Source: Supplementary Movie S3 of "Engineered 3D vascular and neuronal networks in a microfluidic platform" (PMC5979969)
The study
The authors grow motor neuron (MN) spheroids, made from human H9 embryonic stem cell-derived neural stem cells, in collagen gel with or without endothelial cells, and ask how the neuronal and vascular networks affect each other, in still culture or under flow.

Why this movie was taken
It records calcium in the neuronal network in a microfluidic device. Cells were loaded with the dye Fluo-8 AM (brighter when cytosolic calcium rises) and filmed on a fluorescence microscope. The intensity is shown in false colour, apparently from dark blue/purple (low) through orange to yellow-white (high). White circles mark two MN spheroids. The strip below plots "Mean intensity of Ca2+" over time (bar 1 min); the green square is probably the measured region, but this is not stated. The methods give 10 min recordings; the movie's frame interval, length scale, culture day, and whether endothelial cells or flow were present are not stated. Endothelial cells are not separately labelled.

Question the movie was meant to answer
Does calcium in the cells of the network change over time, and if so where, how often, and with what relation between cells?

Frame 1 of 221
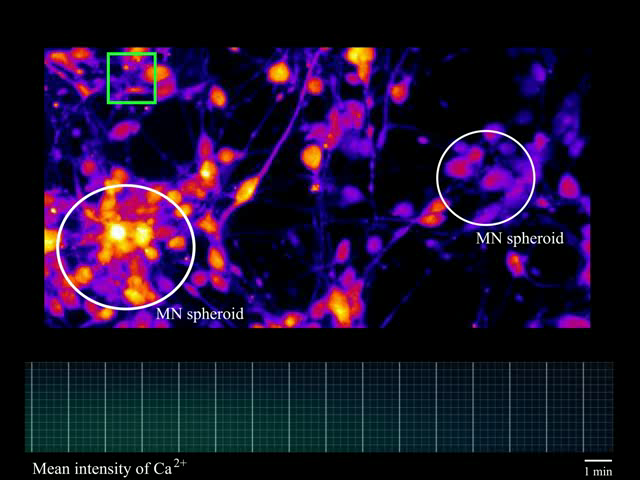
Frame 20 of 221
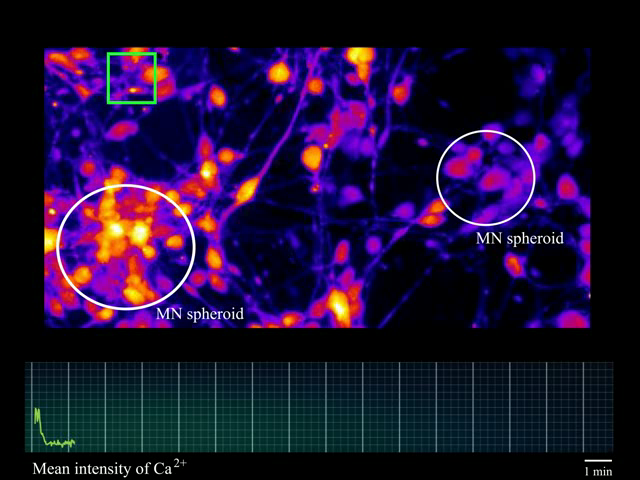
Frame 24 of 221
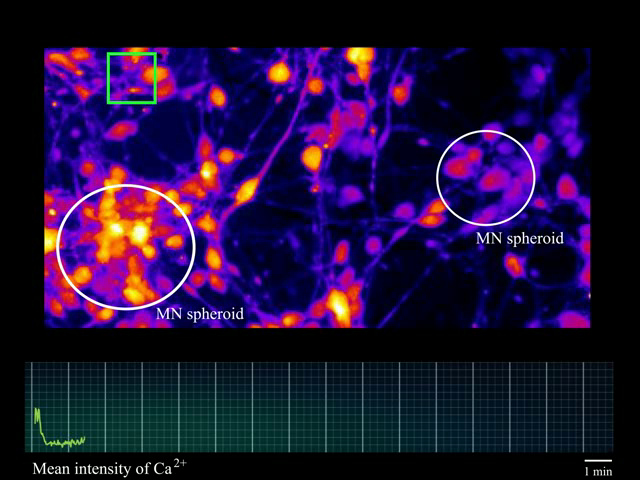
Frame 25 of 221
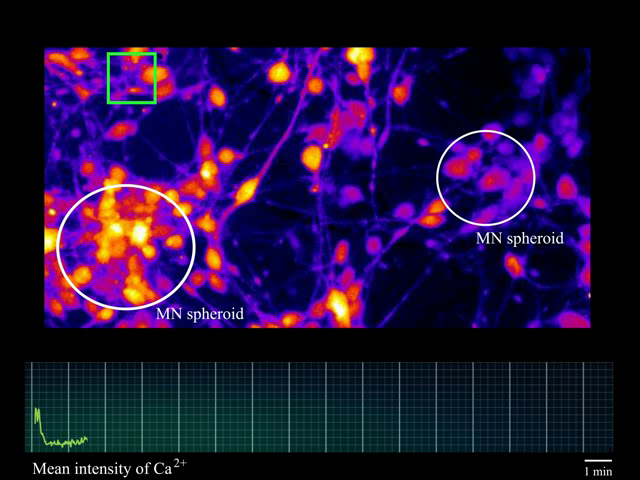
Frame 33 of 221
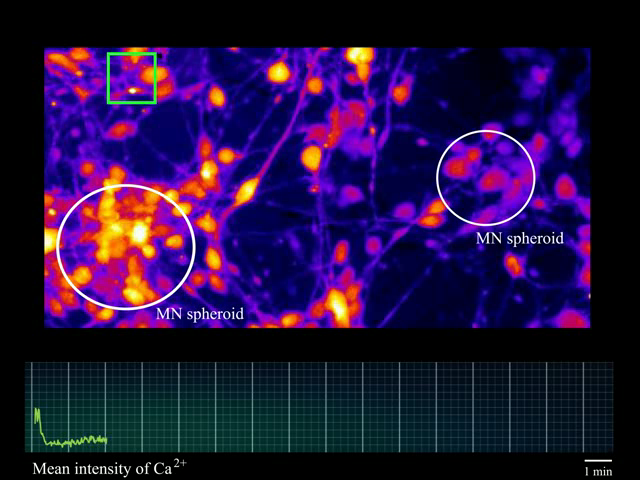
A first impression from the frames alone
A contact next to the round soma flashes, and the strip behind it then stays brighter and looks thicker. Seen: early on the strip is thin and moderately bright, with one tiny spot where it meets the round soma. The spot brightens around frame 57 and is very bright at frame 63. It then fades, but the strip and its end keep gaining Fluo-8 signal. By about frames 108 to 126 the end is a filled, club-like foot that persists to the last frame. The notes recorded only the flash. Inference: a brief local calcium rise may have come before a lasting change at a cell contact, such as a growth cone settling, a process swelling, or a small cell spreading. Established knowledge: calcium transients can regulate growth-cone advance and adhesion. The strip was already brightening before the flash, so cause is not shown, and brighter objects look wider in this display.

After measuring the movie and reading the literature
A spot flashes; the nearby strip hardly widens
A tiny spot beside a round nerve cell lights up with calcium dye in two episodes, but the neighbouring strip, which seemed to thicken afterwards, shows no consistent widening and was dimmer just after the main flash.

Two tests that this finding needs cannot be run: a calcium-insensitive label to separate shape from signal, and a repeat, since neither of the other two movies has calcium dye. Everything below is one strip in one false-colour movie.

The flash is real. A spot a few pixels wide, between the strip's end and the round cell body, exceeds four robust standard deviations in frames 60-67 and 69, and earlier in frames 21-22 and 25-26. That is two episodes; the first reader saw only the second. The excess falls to the field-wide level within several pixels and did not visibly enter the strip. By the movie's time bar the main flash lasted about a minute.

The thickening is not borne out. The strip and its club-shaped foot are present in frame 1. From just before the flash to frames 108-126, one of twelve levels along the strip widened by a pixel or more; from start to end one of twelve widened and six narrowed. The exception, at y125, did gain two pixels between frames 1-10 and 108-126. The test reads an artificial 20% widening as one pixel, so small swelling remains possible. The area above a fixed colour level grew, mostly before the flash; the area above the strip's own half maximum did not. Colour banding explains the impression.

Nor did the strip stay brighter after the flash. Foot and gel dimmed together, from 116 to 105 and from 20 to 12. The foot brightened later, near frames 106-120 and in a local step at 137-141 that the field does not predict. Its sharpness fell while three other regions stayed nearly constant. This speaks against whole-field defocus, which I had favoured, and leaves local movement or a change in the foot's own cell. Neighbouring cells also did not follow one common course.

The best reading is a repeatedly flashing small structure, perhaps a varicosity or filopodial tip, beside an already formed strip. Its identity, contact with the strip, and cause are untested. Among six other candidate sites inspected, three flash clearly. The source paper arrows a similar spot flash in Fig. 5g, and local transients in motor neuron growth cones and neurites are described. No passage or figure that I read reports this strip.

Growth-cone settling, swelling or spreading after the flash is not supported. What remains is an ordinary local transient and a later, unexplained brightening.

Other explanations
A. Growth-cone settling, swelling or cell spreading after the flash. For: adjacent sites; later foot gain; y125 wider. Against: 6 of 12 levels narrower at the end; dimmer right after; tip half-position withdraws 2.5 px by frames 71-80, of which 1.5 px before the flash frames ended, alongside about 2 px local drift. About 4%.
B. Focus or sample drift produces the foot's later gain. For: early fine puncta blur into the strip; foot sharpness falls 0.307 to 0.251; one control neurite widens 4.8 to 8.8 px. Against: sharpness elsewhere is nearly flat (soma 0.188 to 0.185, centre 0.123 to 0.121, right field 0.107 to 0.110), so whole-field defocus is not supported, only local movement. About 35%.
C. Calcium or dye rise in the foot's own cell, unrelated to the flash. For: local filled patch and step at 137-141. Against: one site, false colour. About 50% for the late step; can coexist with B.
D. Compression or splice artefact for the flash. Against: smooth over more than ten frames, repeated at one place. Under 3%.
E. Debris or a particle moving through focus at the spot. Against: the spot persists between flashes. Its drift of about 2 px matches its surroundings. About 10%.

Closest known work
Nearest opened: PMC5670157 (passages read): spontaneous local Ca2+ transients in axonal growth cones of mouse motoneurons, linked to axon elongation and growth-cone form. Same: local transients in motor neurons. Differs: identified growth cones, many cells and manipulations; human 3D network and unidentified spot here.
PMC5895056 (opened, passages): motoneuron transients commonly classed as 'global' or 'local'; detector for small neurite events. No shape change.
PMC5979969 (source, opened): spot flash in Fig 5g.
PMC3907062 (not opened; abstract opening only): oscillatory filopodial calcium entry in Xenopus growth cones. PMC11658684, PMC3049770, PMC3788765 (not opened; abstract openings only): filopodial contacts.
Left as new: only this one site's 2 flash episodes and a later foot brightening, with no shown link.

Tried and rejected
First width test at 4 strip levels was replaced by 12 levels with frame-by-frame spread. The 'round soma' width fit caught the wrong peak in early windows and was not used. The y141 width in frames 58-66 is contaminated by the flash and not used. Regression on gel and somata was fitted on frames 1-57 and extrapolated; its sign at 74-100 depends on the control. Whole-field focus drift as the main cause: not supported by the sharpness test. Global registration is biased by static overlays. An automatic search gave 86 transient sites, many on overlay edges or moving edges, so no count of true flashing spots is claimed beyond the 3 of 6 other sites inspected. Luminance was not used because the colour table is nearly flat there in the red-purple range (established knowledge).

